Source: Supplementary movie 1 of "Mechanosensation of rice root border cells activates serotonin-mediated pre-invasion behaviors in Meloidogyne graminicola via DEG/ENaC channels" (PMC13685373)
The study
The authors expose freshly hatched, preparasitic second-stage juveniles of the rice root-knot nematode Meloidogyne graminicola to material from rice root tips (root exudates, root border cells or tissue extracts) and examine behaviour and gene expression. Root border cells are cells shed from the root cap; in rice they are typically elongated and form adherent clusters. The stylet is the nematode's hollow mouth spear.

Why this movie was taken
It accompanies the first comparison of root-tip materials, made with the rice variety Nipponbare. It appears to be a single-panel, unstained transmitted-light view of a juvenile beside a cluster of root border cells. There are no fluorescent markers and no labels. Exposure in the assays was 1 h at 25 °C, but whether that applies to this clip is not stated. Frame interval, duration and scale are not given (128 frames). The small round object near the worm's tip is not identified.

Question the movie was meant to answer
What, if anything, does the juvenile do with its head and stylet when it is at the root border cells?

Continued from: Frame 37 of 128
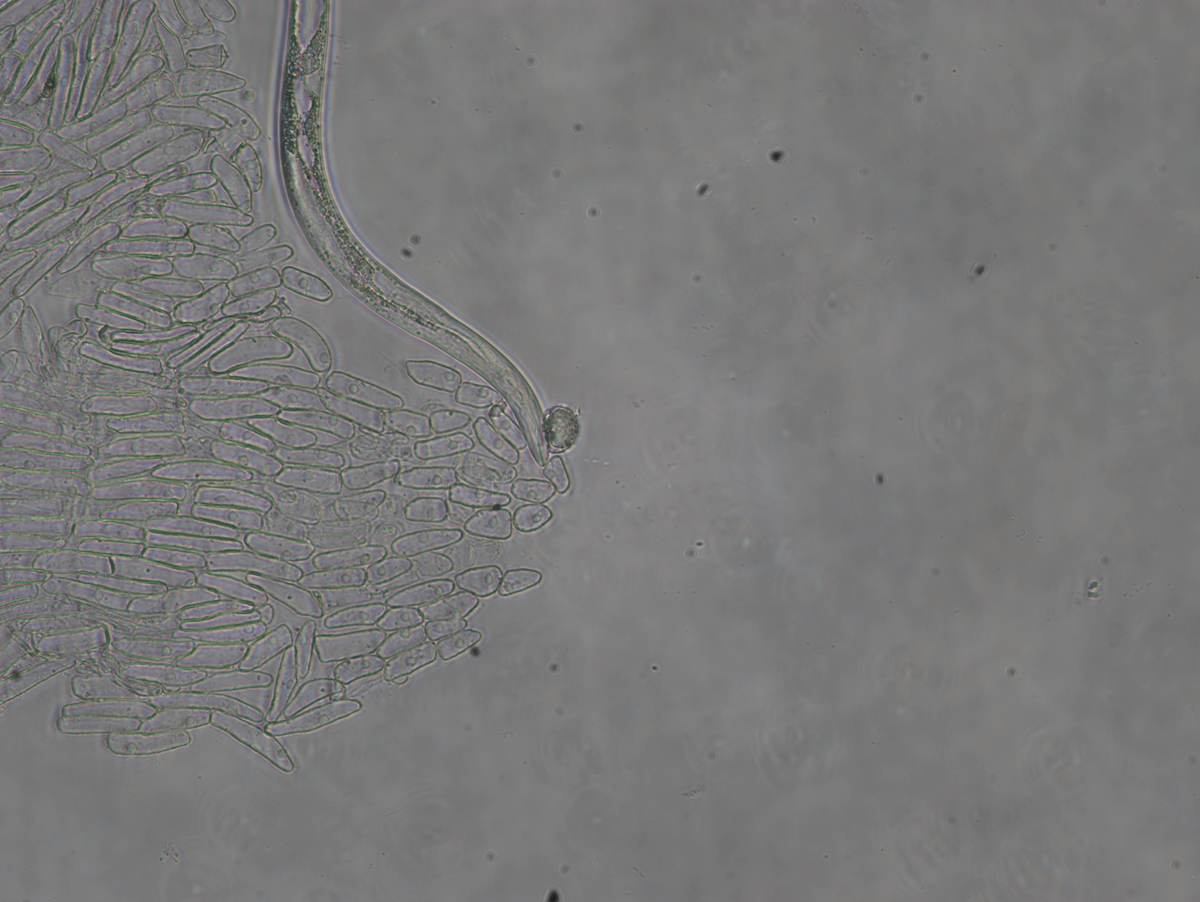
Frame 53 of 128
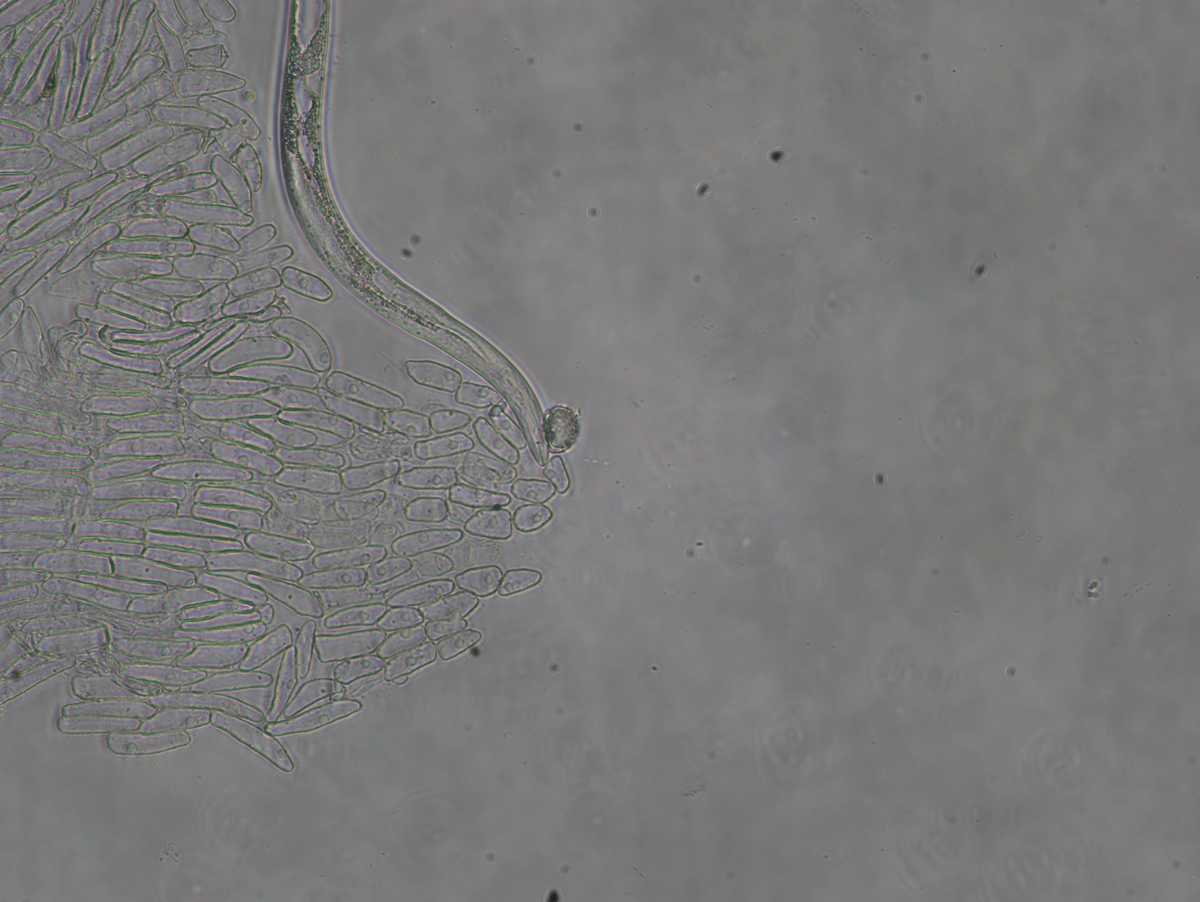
The juvenile goes on thrusting its stylet, with four forward strokes in this interval, at frames 38, 42, 47 and 51, about four frames apart. The knob drives forward quickly, slides back more slowly, and often pauses at the rear before the next stroke. The moving parts are the stylet and the pharyngeal lining just behind it; movement fades out in front of the median bulb. No pumping of the bulb is detectable, so the worm is probing without visible sucking or rhythmic pumping of secretion.

The head does not sweep or retreat, and the body-wall muscles make no visible bend. The border cells beside the head keep their walls while small bodies inside them continue to shift. The fine row of specks beyond the head keeps its spacing, probably because it is stuck to the glass or held in mucilage.

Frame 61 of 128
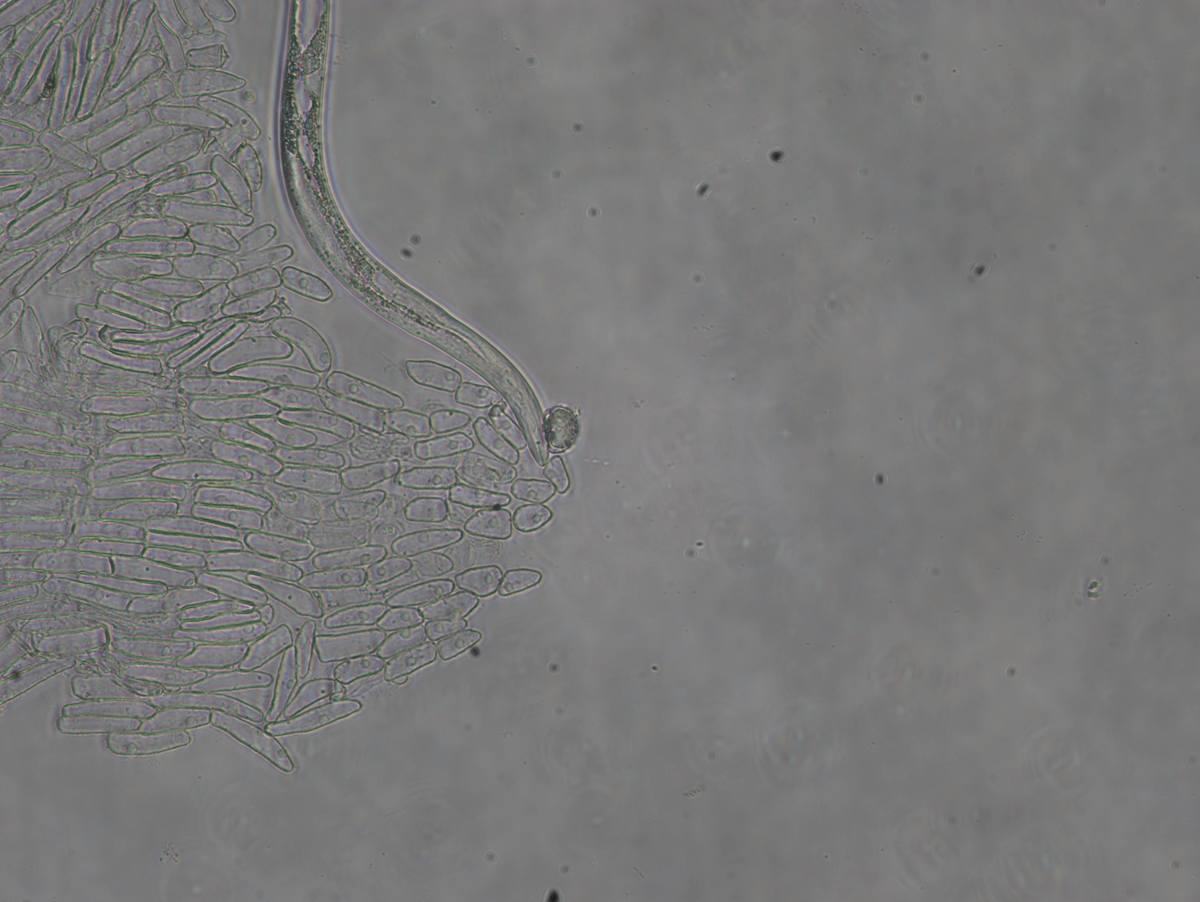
The juvenile keeps probing to nearly the midpoint of the clip, with two more forward strokes of the stylet around frames 55 and 59 and the knob back at the rear by frame 61. The size of the stroke, about an eighth of the stylet's length, has hardly changed, so there is no sign of the stylet gaining depth from stroke to stroke as it might if it were working through a wall.

The head and trunk hold their posture, and the border cells touching the head keep their walls. The faint row of specks beyond the head neither lengthens nor moves away, so it gives no evidence of secretion. Sustained contact and sustained probing movements are both supported; whether border-cell chemicals, touch or a spontaneous rhythm drives them cannot be separated here.

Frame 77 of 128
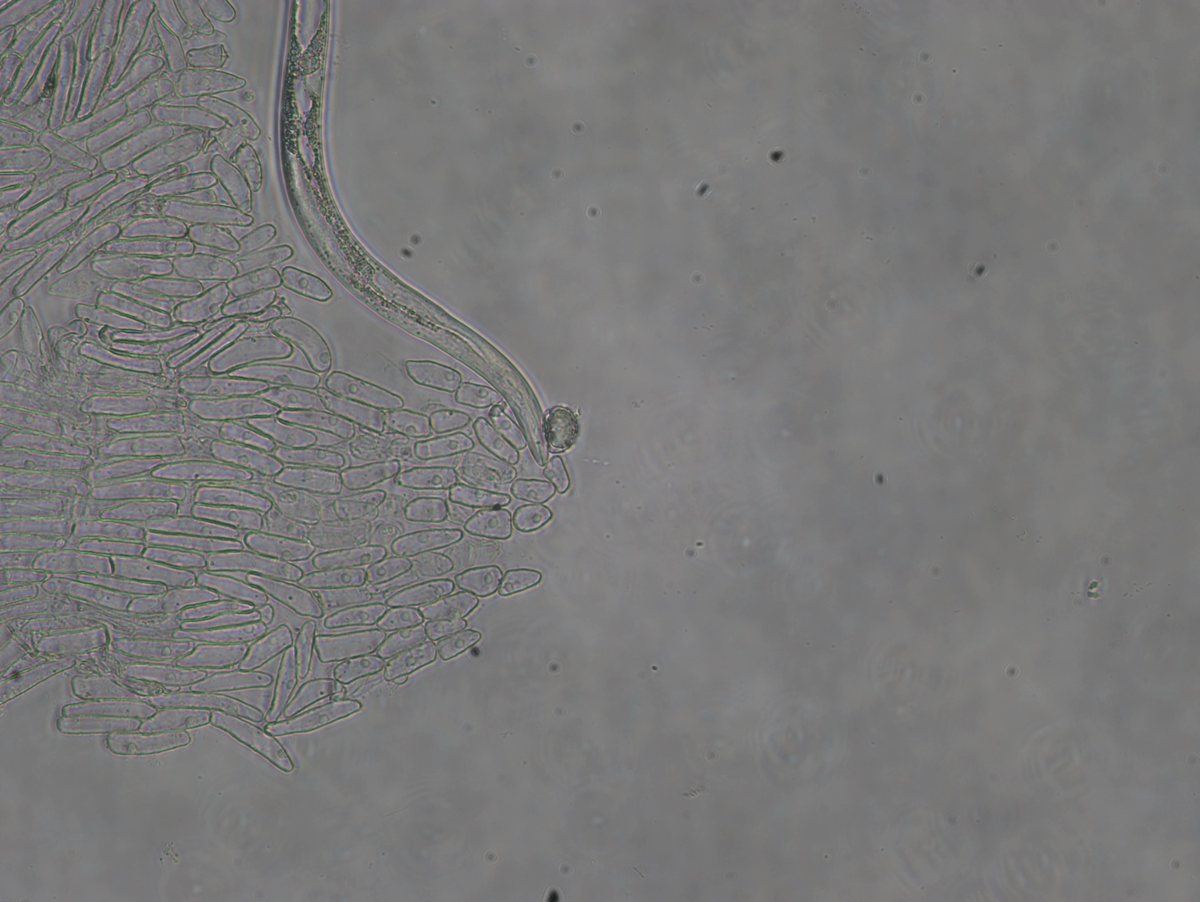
The juvenile thrusts its stylet four more times, at frames 62, 66, 70 and 73. The stroke at frame 73 brings the knob as far forward as any so far, and the knob then slides back and rests at the rear through frame 77. These pauses break up the rhythm, so probing comes as strokes and short rests rather than as a steady oscillation.

The gradual taper fits a root-knot head at this focus, with a stylet and basal knob, a pharyngeal tube and an oval median bulb behind them in order. The lips keep the same contact, with no sweep or withdrawal. The stylet point is still not seen beyond the lips, and the adjoining border cells keep their walls, giving no sign of piercing.

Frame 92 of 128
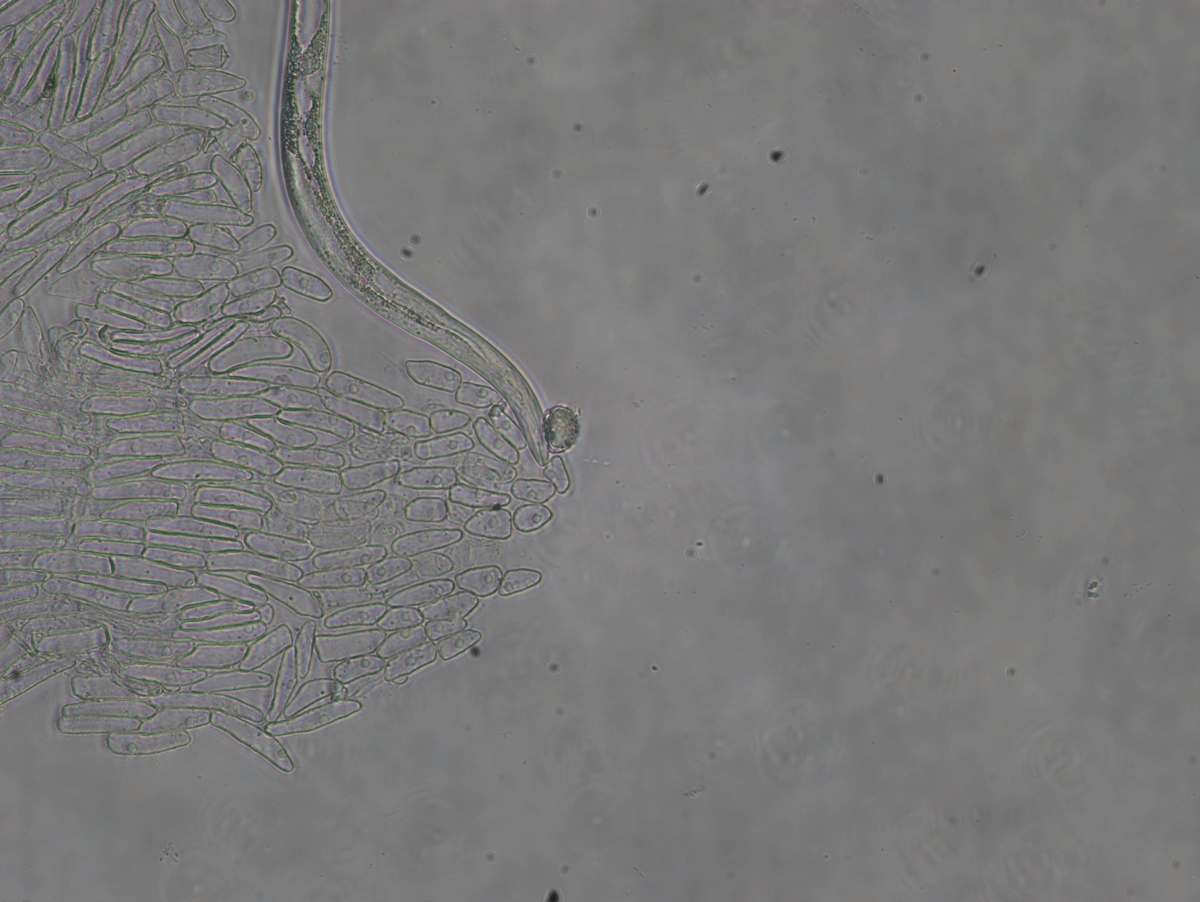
The juvenile continues to probe, with stylet strokes at frames 78, 82, 85 and 89 and the next one starting at frame 92. The stroke remains a small fraction of the stylet's length, and the head does not sweep, retreat or advance.

The stylet is roughly three-quarters as long as the small border cell at the lips, so a full extension could reach well into that cell, yet these strokes are far shorter. The cell's walls do not move with them, and no puncture or visible secretion appears. Some border-cell material does change, at the opposite margin of the raft, where a small crumpled cell end shifts or changes shape against its neighbours. It is too far from the head to be the work of the stylet and probably reflects settling or loss of turgor.

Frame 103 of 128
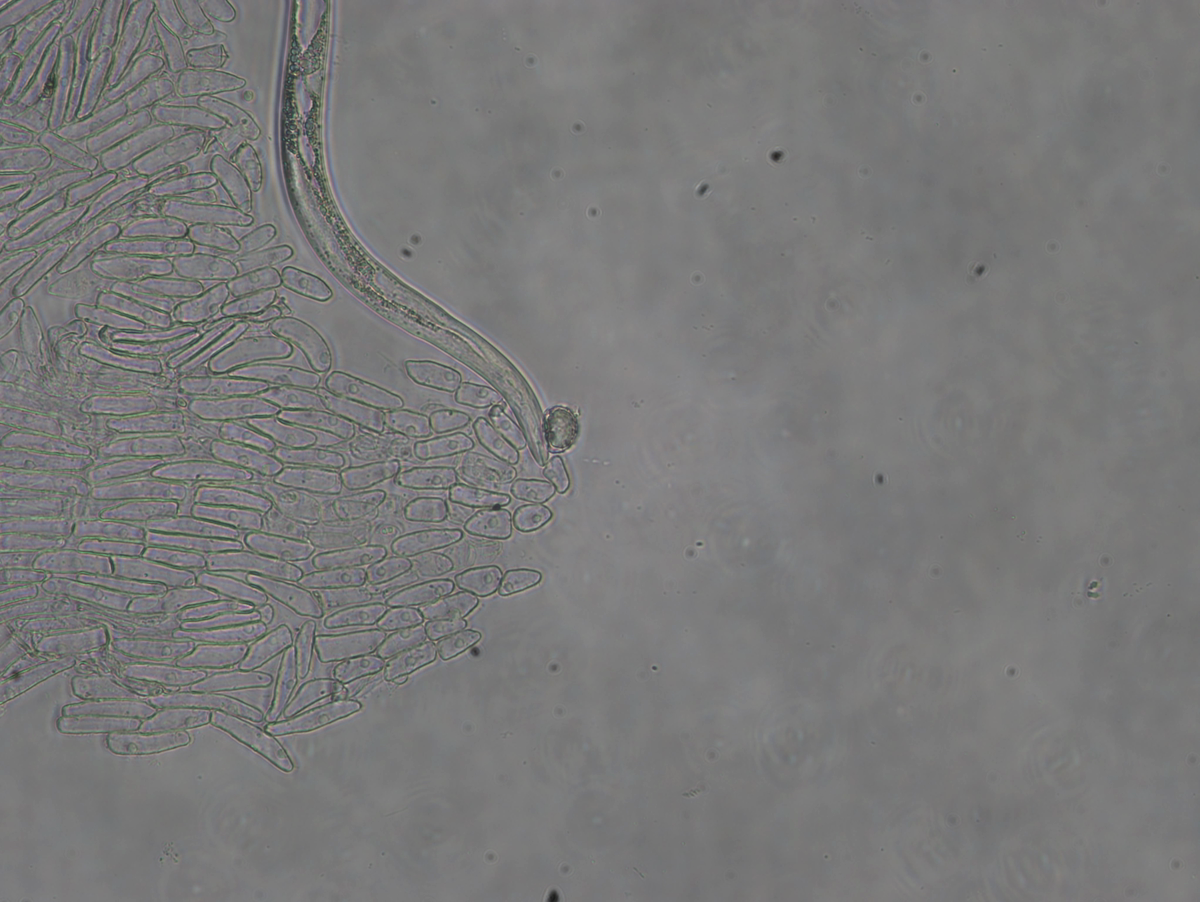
The juvenile makes two more stylet strokes, at frames 93 and 97, and then pauses. From frame 99 to frame 102 the knob sits at the rear, the longest rest so far, and it begins to move forward again at frame 103. Probing is therefore intermittent, and the worm can stop it without moving its head or body.

The gut fits the same orientation. Dense granules, probably intestinal lipid, begin roughly five body widths behind the lips, beyond the median bulb, as expected where the pharynx and its glands give way to or overlap the intestine. The lips keep contact with the marginal border cells, and the touching cells show no puncture or turgor loss.

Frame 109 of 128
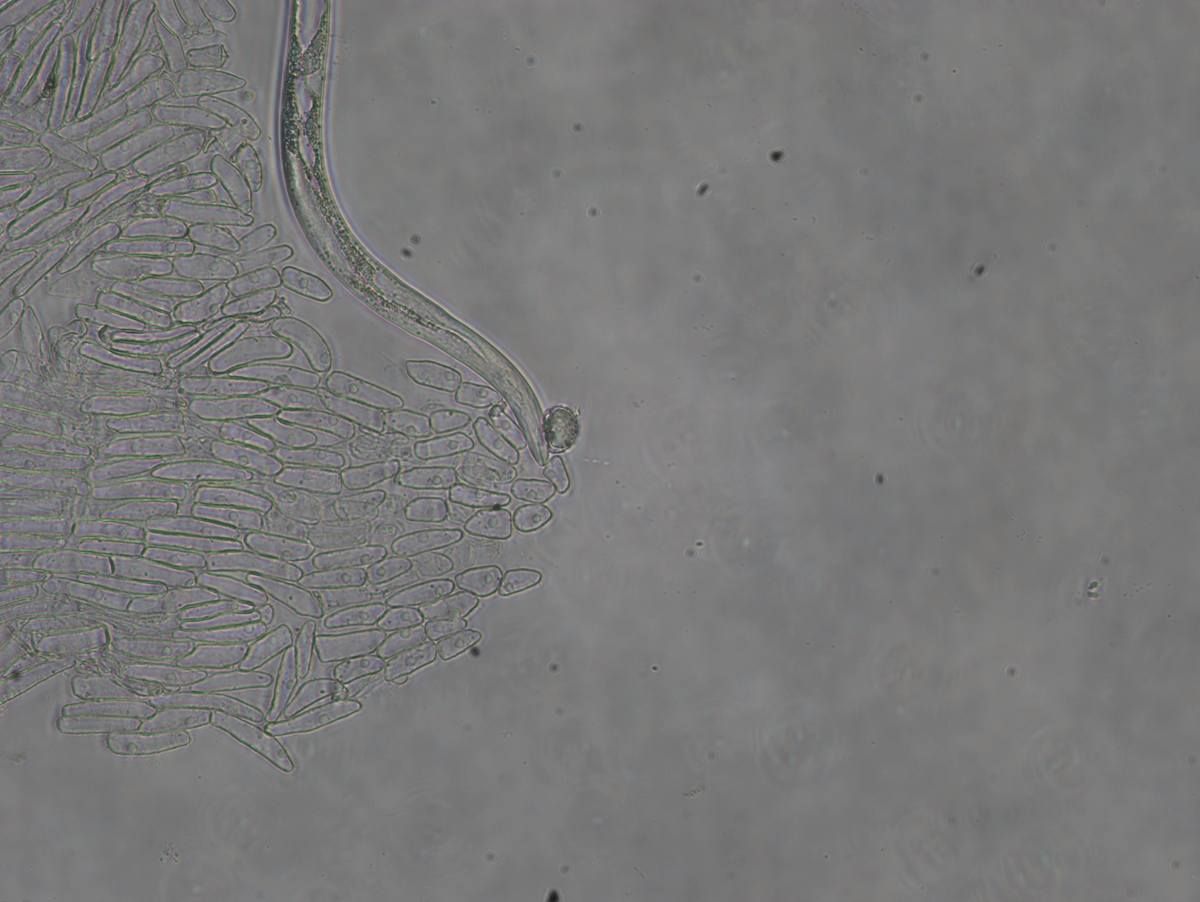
The juvenile resumes stylet thrusting after its rest, with strokes at frames 104 and 107 and another under way at frame 109. The rhythm is back to about one stroke every three frames. The head, trunk and contact with the marginal border cells are unchanged.

The border cells show slow internal movement. Small bodies and strands shift within fixed walls in many of them, while some cells and faint empty outlines stay inert, and the rounded bodies, probably nuclei, hold position. Directed streaming cannot be proved, because the frame interval is unknown and the shifts are only slow or irregular, but the contrast with inert neighbours suggests that many of these cells are alive and could be secreting. A small paired particle also enters the fluid beside the raft's far margin, far from the head. Intact outlines do not exclude a puncture, because a small wound could seal or turgor could fall without the stiff wall visibly collapsing.

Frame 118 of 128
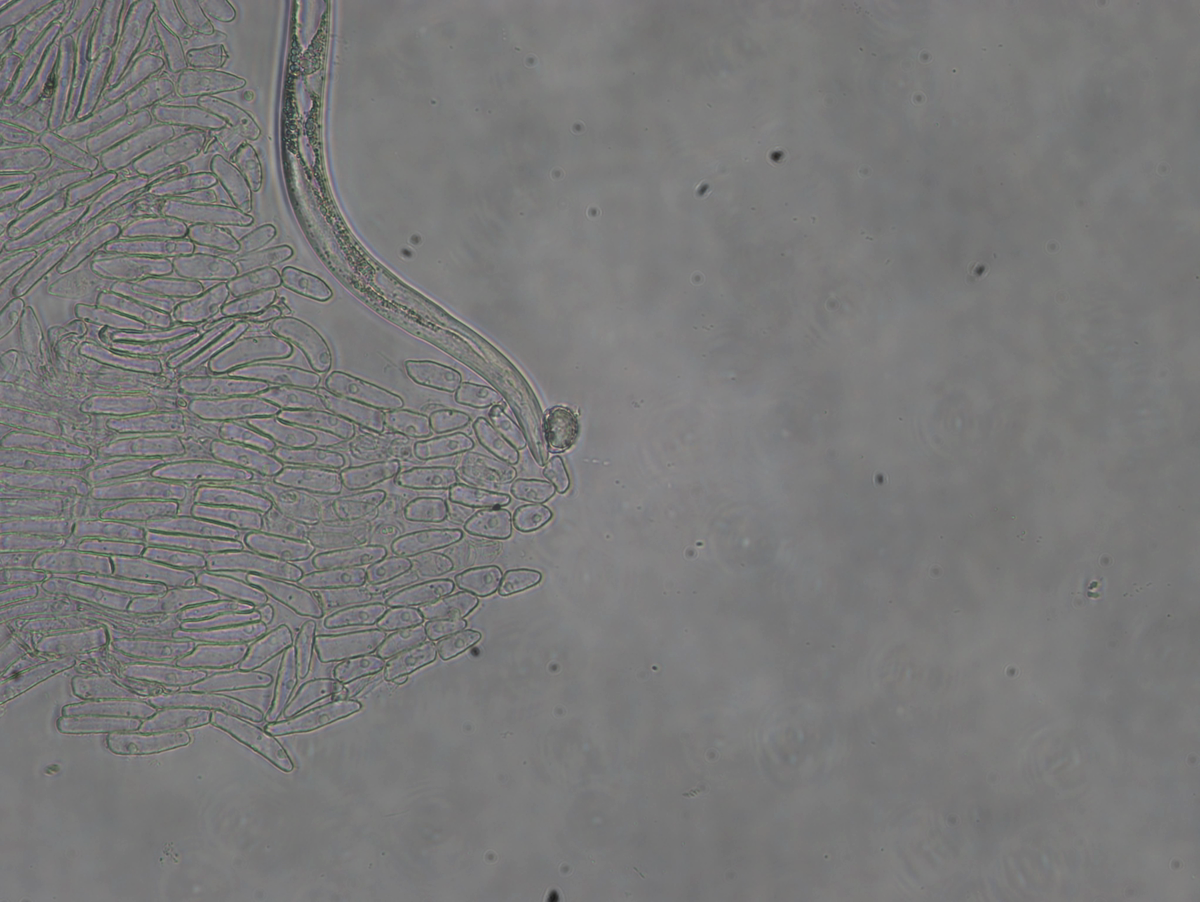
The juvenile thrusts its stylet three times, at frames 110, 113 and 116, evenly spaced and among the fastest sequences so far. The knob travels forward by about an eighth of the stylet's length and returns each time, while the head does not sweep or withdraw and the touching border cells keep their walls.

The paired particle drifts through the fluid beside the far margin of the raft. It moves fast at first, slows without stopping and then picks up again, covering about half a border-cell length. It could be debris or a microbe, and it is too far from the worm's head to be a secretion. Free movement there makes it more likely that the fixed row of specks beyond the head is stuck to the glass or held in mucilage.

